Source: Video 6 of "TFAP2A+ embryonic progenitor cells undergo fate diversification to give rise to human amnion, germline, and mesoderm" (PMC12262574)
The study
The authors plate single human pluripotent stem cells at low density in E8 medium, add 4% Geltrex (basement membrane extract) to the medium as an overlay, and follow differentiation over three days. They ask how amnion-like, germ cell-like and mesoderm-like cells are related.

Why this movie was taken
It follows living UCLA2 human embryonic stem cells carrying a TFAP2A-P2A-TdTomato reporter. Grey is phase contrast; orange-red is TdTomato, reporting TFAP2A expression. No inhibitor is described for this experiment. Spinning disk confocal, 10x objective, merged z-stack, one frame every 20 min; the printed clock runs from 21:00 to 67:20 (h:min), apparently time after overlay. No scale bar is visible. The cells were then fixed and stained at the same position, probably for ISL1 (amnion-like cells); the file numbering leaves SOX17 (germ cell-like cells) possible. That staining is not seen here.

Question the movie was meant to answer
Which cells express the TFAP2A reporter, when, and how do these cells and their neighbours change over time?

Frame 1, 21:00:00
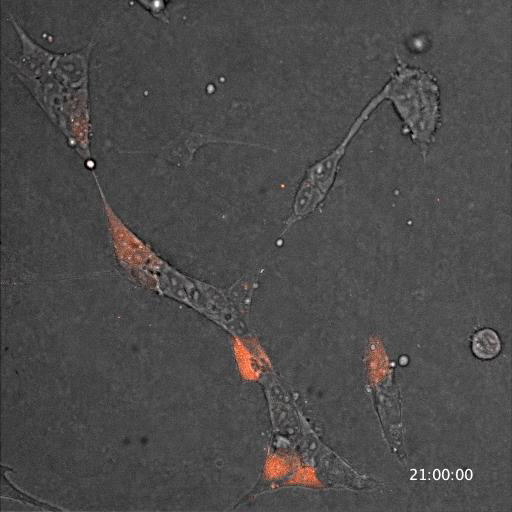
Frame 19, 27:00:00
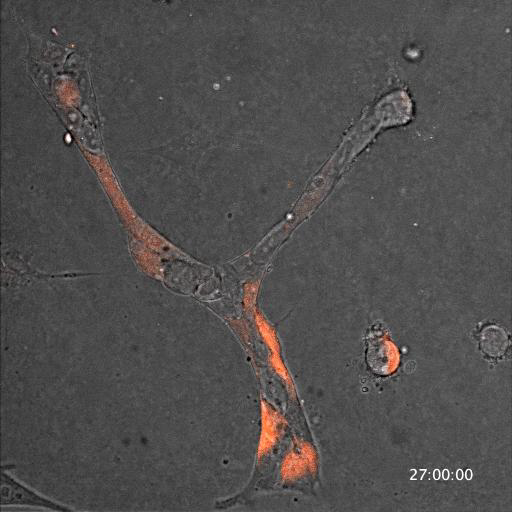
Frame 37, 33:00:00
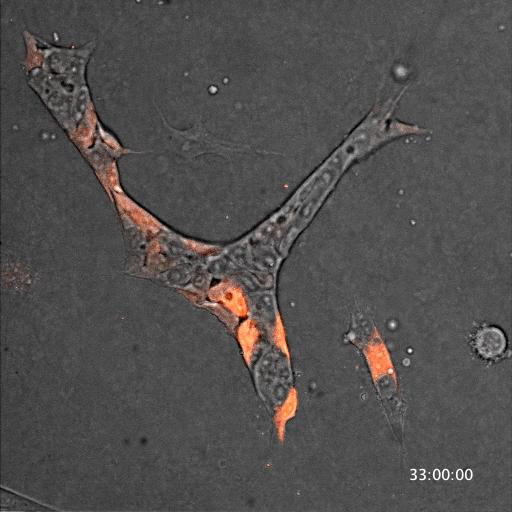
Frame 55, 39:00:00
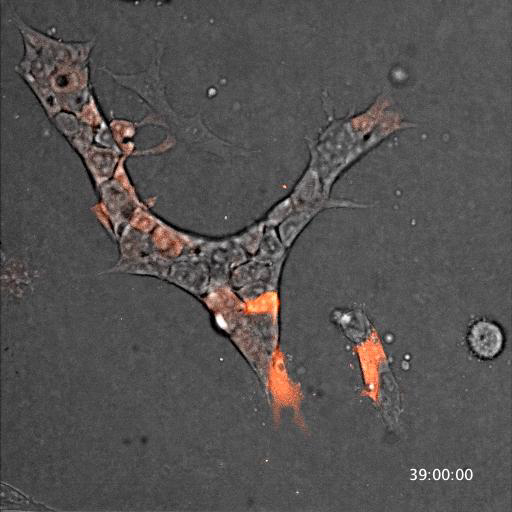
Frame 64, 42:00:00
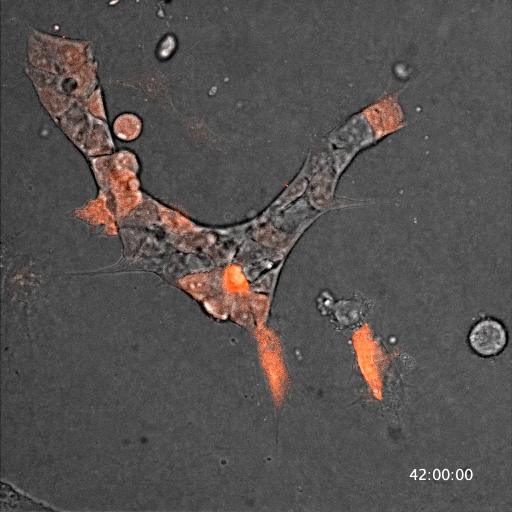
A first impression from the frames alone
Timing of activation may predict outcome: early bright groups stay bright, late activators stay intermediate, dilute or die. Frames: the two brightest groups late in the movie occupy the lower-arm and detached regions that already held bright or clearly positive cells at 21 h. The late-rising regions (about 40 to 44:40) mostly reach intermediate levels: the left arm becomes dim and mixed by 61:00, and two daughters from the right-arm cap fragment at 61:40. Inference: an early competence window or a stronger, longer signal may stabilise TFAP2A output, whereas a later response is weaker or transient. Position or founder clone could explain the same pattern. Lineages are incomplete, and some bright cells left and re-entered the imaged depth.

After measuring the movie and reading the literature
Early reporter switch-on does not reliably predict brightness
Across three filmed positions, three of five cell patches that were bright at 21 hours stayed bright and one of two that started near background became the brightest in its field, so the timing rule suggested by one movie is not supported by this small sample.

The first reader proposed that cells switching on TFAP2A early stay bright, whereas later ones stay intermediate, dilute or die. The decisive tests (nuclear tracks from before 21 h, many positions, BMP pulses) cannot be run on these files. What can be counted is patches: five already bright at 21 h and two near background, in three positions.

In the red-only film of this position the description partly holds. The lower arm is brightest at 21 h (p98 133) and at 61 h (188); the detached group rises from 82 to 167. The left arm, however, was not late. Its main cell measured 80 at 21 h, equal to the detached group (visible), yet the arm ends at 55. Its change at 40-44 h is mostly more area becoming weakly positive. The right tip is late in this field: faint by 24-26 h, faster at 39-42 h, 128 at 51 h. That fits the first reader. The lower arm is not a continuous bright lineage; bright cells disappear and reappear around the clump, probably by changing depth.

Elsewhere the rule does not hold together. In media-5 the early-bright patch does persist (95 to 143), which supports it, but an edge group near background at 21-26 h overtakes it and reaches 241. That group has a faint outline at 21 h, so its true onset is unknown. In media-9 both early-bright patches fail: one fragments near 37 h, the other falls from 168 to 77. In total 3 of 5 early patches persist and 1 of 2 late ones becomes brightest. That is too few to refute an association, and gives no support to a predictive rule. A media-3 cell that climbs to the display ceiling at 36-40 h came from a group positive from 4 h, so I do not count it.

Brightness is also a poor stand-in for fate. In Fig. 4i part of the lower arm is ISL1-positive, while the detached group, bright throughout, has no visible ISL1; in Fig. 4f-g the late-brightening media-5 group is SOX17-positive.

The broader idea is in the paper: Fig. 5h draws early, sustained TFAP2A for amnion-like progenitors and a late transient for mesoderm-like ones, and an early BMP block removes TFAP2A. Teague et al. showed that integrated BMP signalling governs amnion-like fate.

Seen: region levels, counts, left-arm positivity at 21 h. Inferred: depth changes and patch identity. Untested: any competence window. Established knowledge: a stable fluorescent protein outlasts its gene's activity, so reporter timing is only an indirect clock.

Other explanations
1) Early competence window stabilises TFAP2A output (about 15%; untested). For: 3 of 5 early-bright patches persist; BMP receptor block in the first 24 h prevents TFAP2A induction (paper). Against: 2 of 5 fail, 1 of 2 late patches becomes brightest. That early BMP is needed at all does not show that earlier reporter onset is better.
2) Fate-dependent TFAP2A trajectories, as the authors draw (about 50% as a contributor, overlapping with the best explanation). For: Fig. 5h; the left arm disperses into dim migratory cells. Against as a sole cause: the detached bright group lacks visible ISL1 in Fig. 4i, and the media-5 SOX17+ group is still bright at 67 h although the schematic has germ cell-like progenitors falling.
3) TdTomato stability plus dilution by division or spreading (about 40% as a contributor to left-arm dimming; no dilution measurement made). Does not explain the media-5 rise.
4) Focus, depth and cell shape (about 60% as a contributor to jumps; under 15% as the whole pattern). For: 28% step, fluctuating speck, mitotic flashes. Against: groups move in opposite directions in the same frames.

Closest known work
PMC12262574 (source, opened): timing of TFAP2A linked to fate in schematic Fig. 5h, and an early BMP requirement; differs in not claiming that onset time predicts final reporter brightness.
PMC10874454 (opened in passages), the nearest other paper: Teague et al. 2024 tracked BMP/SMAD4 histories in single hPSCs and linked them to ISL1+ amnion-like fate; duration correlates with fate, but level and duration act through the time integral. Same: stronger or longer BMP favours amnion-like fate. Differs: signalling reporter, added BMP4, no TFAP2A-TdTomato.
Left as new: only the specific onset-to-brightness rule, which these counts do not support.
Abstracts only, not opened: PMC11272160 (BMP-driven cascade in amnion specification), PMC10203729 (PGCs and amnion from TFAP2A-positive progenitors), PMC10326346 (BMEx overlay raises BMP/SMAD and TFAP2A).

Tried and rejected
Overlay threshold curves dropped for the red-only movie. The blob table merged touching cells. Global bleaching rejected because groups change in opposite directions in the same frames. Spliced frames not seen (smooth frame differences). media-3 as a refutation withdrawn: its bright cell was in a group already positive at 4 h. The media-3 right-group box did not confirm a late rise (p98 36-47); the clock mask overlaps it, so it is uninformative. The media-5 speck is not a usable intensity standard. The lower-arm box was enlarged from frame 81 and includes debris, so p98 is used and not the integral. Not run: nuclear tracking, per-cell dilution, pre-21 h history, any perturbation.

